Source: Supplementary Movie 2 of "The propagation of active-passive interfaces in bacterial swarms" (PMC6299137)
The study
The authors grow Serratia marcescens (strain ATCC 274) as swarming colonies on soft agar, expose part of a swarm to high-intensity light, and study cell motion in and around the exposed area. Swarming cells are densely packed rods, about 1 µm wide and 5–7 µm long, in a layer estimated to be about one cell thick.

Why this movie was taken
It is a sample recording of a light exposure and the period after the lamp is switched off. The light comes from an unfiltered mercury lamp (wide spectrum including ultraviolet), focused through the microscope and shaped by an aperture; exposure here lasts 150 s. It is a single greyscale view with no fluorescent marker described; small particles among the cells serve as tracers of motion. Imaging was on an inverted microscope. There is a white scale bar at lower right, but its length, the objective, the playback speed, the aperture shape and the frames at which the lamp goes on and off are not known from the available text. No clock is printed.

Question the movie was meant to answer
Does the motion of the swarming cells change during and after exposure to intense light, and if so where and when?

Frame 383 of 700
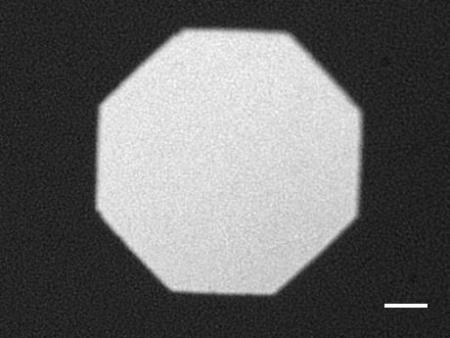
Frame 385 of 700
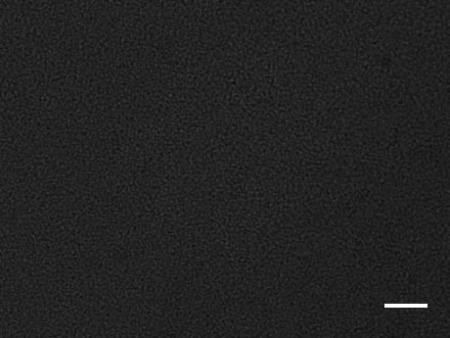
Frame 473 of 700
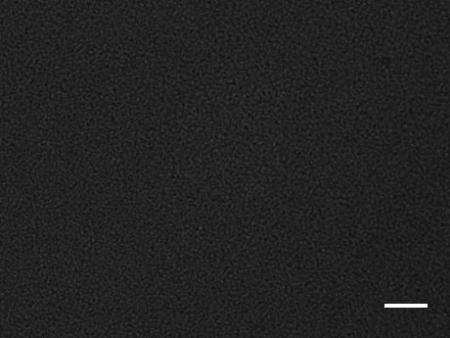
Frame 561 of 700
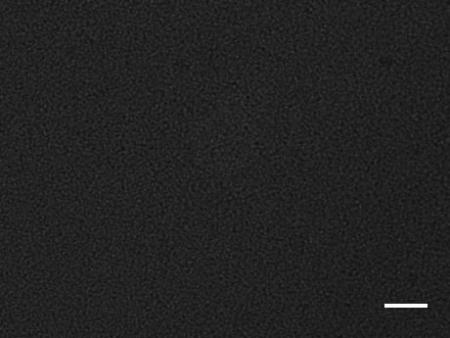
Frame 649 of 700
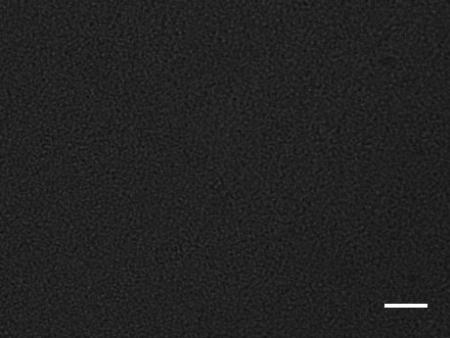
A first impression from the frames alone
Stopped cells are released from the border inward while the core stays frozen, so active neighbours appear to dissolve the domain. After lamp-off the domain of unchanging grain narrows from a little over 4 scale-bar lengths across to about 2.8 (frame 473), about 1.8 (frame 561) and nothing (about frame 650). The core still matches its lamp-off pattern at about 0.97 and then 0.9 until the border arrives. Places that stopped at about the same time are freed earlier if they lie nearer the border. Motors recovering on a clock set by dose would loosen such places together. Inference: swimmers at the border pull inert rods away and mix them in, so the colony heals a paralysed region mechanically. An untested alternative is that contact with, or diffusible help from, active neighbours restarts damaged cells.

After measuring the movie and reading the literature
Active swarm eats away light-stopped patch from border
After the lamp goes off, the patch of light-stopped bacteria shrinks from its border inward while its centre stays frozen, and is gone about 100 s later; the paper itself reports this and explains it as erosion by the moving neighbours.

What could not be tested comes first. No movie removes the active neighbours and no freed cell can be followed, so the pattern is seen but its cause is inferred.

A Serratia swarm is a dense layer of rods in swirling motion. Where the lamp shone long enough the rods stop, and the fine grain of the image stops changing. I mapped where grain stays the same over ten frames: correlation is 0.8-0.9 inside the stopped patch and about zero outside.

The first reader's observation is right for the one domain in this movie. From lamp-off (frame 385) the patch shrinks from 3.6 scale bars in equivalent diameter to 2.5 at frame 473 and 1.5 at 557, and the core goes between 605 and 631, about 100 s after lamp-off. The core keeps its own grain until the border arrives.

Distance to the border predicts release better than arrest time (R2 0.91 against 0.77). In 9 of 9 arrest-time bins, places nearer the border were freed earlier, by up to about 70 s. The ranking held in 7 of 7 analysis settings, and arrest times are repeatable (0.97), so noise does not create it. Against this reading, arrest time keeps an independent link to release (partial -0.31 to -0.58), so a dose-dependent recovery peaking at the centre is not ruled out by this movie.

Shrinkage recurs in Movies 4 and 6, and slightly in Movie 3; the unexposed Movie 1 has no frozen area. In Movie 4 release again follows distance (rho 0.90) and the core's grain survives 2 of 2 gaps. In Movie 6 two still beads leave one after the other, but a larger clump stays put, possibly stuck.

The source paper reports this as its main subject. Figs 1a and 2a-e and this movie's caption describe a passive domain eroded by the swarm; Fig. 3 shows border vortices; Fig. 4 follows a bead that waits, trembles and is swept out. Its supplement states that reversible paralysis ends suddenly within about 5 s and that stronger exposure gives no recovery in 60-300 s. Mechanical erosion is the best account, about 85%. This movie used 180 uW, under the stated 220 threshold for permanent passivation but for longer, so recovery is not strictly excluded; restarting of cells by neighbours gets 4%.

Two small things are absent from what I read: the release-against-arrest test, and near-linear rather than square-root shrinkage in this one octagon example. The finding is real and correct in outline, but it is the published result.

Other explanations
1. Self-recovery on a dose clock (about 10%). For: arrest time alone explains 77% of release variance and keeps a partial correlation of -0.31 to -0.58 in all 7 settings; a smooth dose peak at the centre would also give an inward front without holes. Against: distance does better in 7 of 7 settings and this is not due to unrepeatable arrest times; visible lamp brightness does not predict release (rho 0.07, only a stand-in for UV dose); self-recovery in the paper is fast and sudden; the half-plane front moves from its border.
2. Reactivation of damaged cells by contact with, or diffusible help from, active neighbours (about 4%). For: it makes the same front. Against: passive beads are extracted too, so it is not needed; no positive evidence. Untested.
3. Artefact of focus, drift, display or compression (below 1%). Against: about 0 outside and 0.8-0.9 inside in the same frames; drift at most 0.15 px; brightness after lamp-off 35.6 to 34.5; Movie 1 gives zero.
Erosion whose local speed depends on dose would fit the leftover arrest correlation. Inference only.

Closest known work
PMC6299137 (the source, opened): same movie, same phenomenon, same mechanical explanation with bead evidence. What is left as new is only the arrest-versus-distance test and the near-linear shrinkage in one example. PMC8748659 (abstract opening only): light-driven synthetic swimmers with passive particles in a crowded state; not the same event. PMC9200279 (abstract opening only): immobile clusters arising within a Bacillus swarm; opposite direction. PMC10434198 (abstract opening only): swarming Capnocytophaga carries nonmotile microbes; related transport, no eroding domain. A later paper from this group on quenching active swarms is recalled from memory; searches did not return it, so it was not checked.

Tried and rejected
Frame differences did not find lamp switching because the moving swarm exceeds the threshold everywhere; brightness was used. Lit-phase areas before about frame 290 and jumps to 25,000-30,000 px are unreliable (static lamp texture and octagon rim), so only post-lamp areas are used. Healed region in Movie 4: lag-1 correlation is higher than far away in all 5 clips with a healed region (0.32-0.41 against 0.22-0.26), the direction expected if inert cells dilute the swarm, but position is confounded and there is no pre-exposure map, so not used. Movie 4 maps at frames 41 and 79 straddle cuts and serve only as across-cut tests. The high-correlation 9.7% in Movie 1 was image margin and scale-bar area: it vanished when margins were removed.

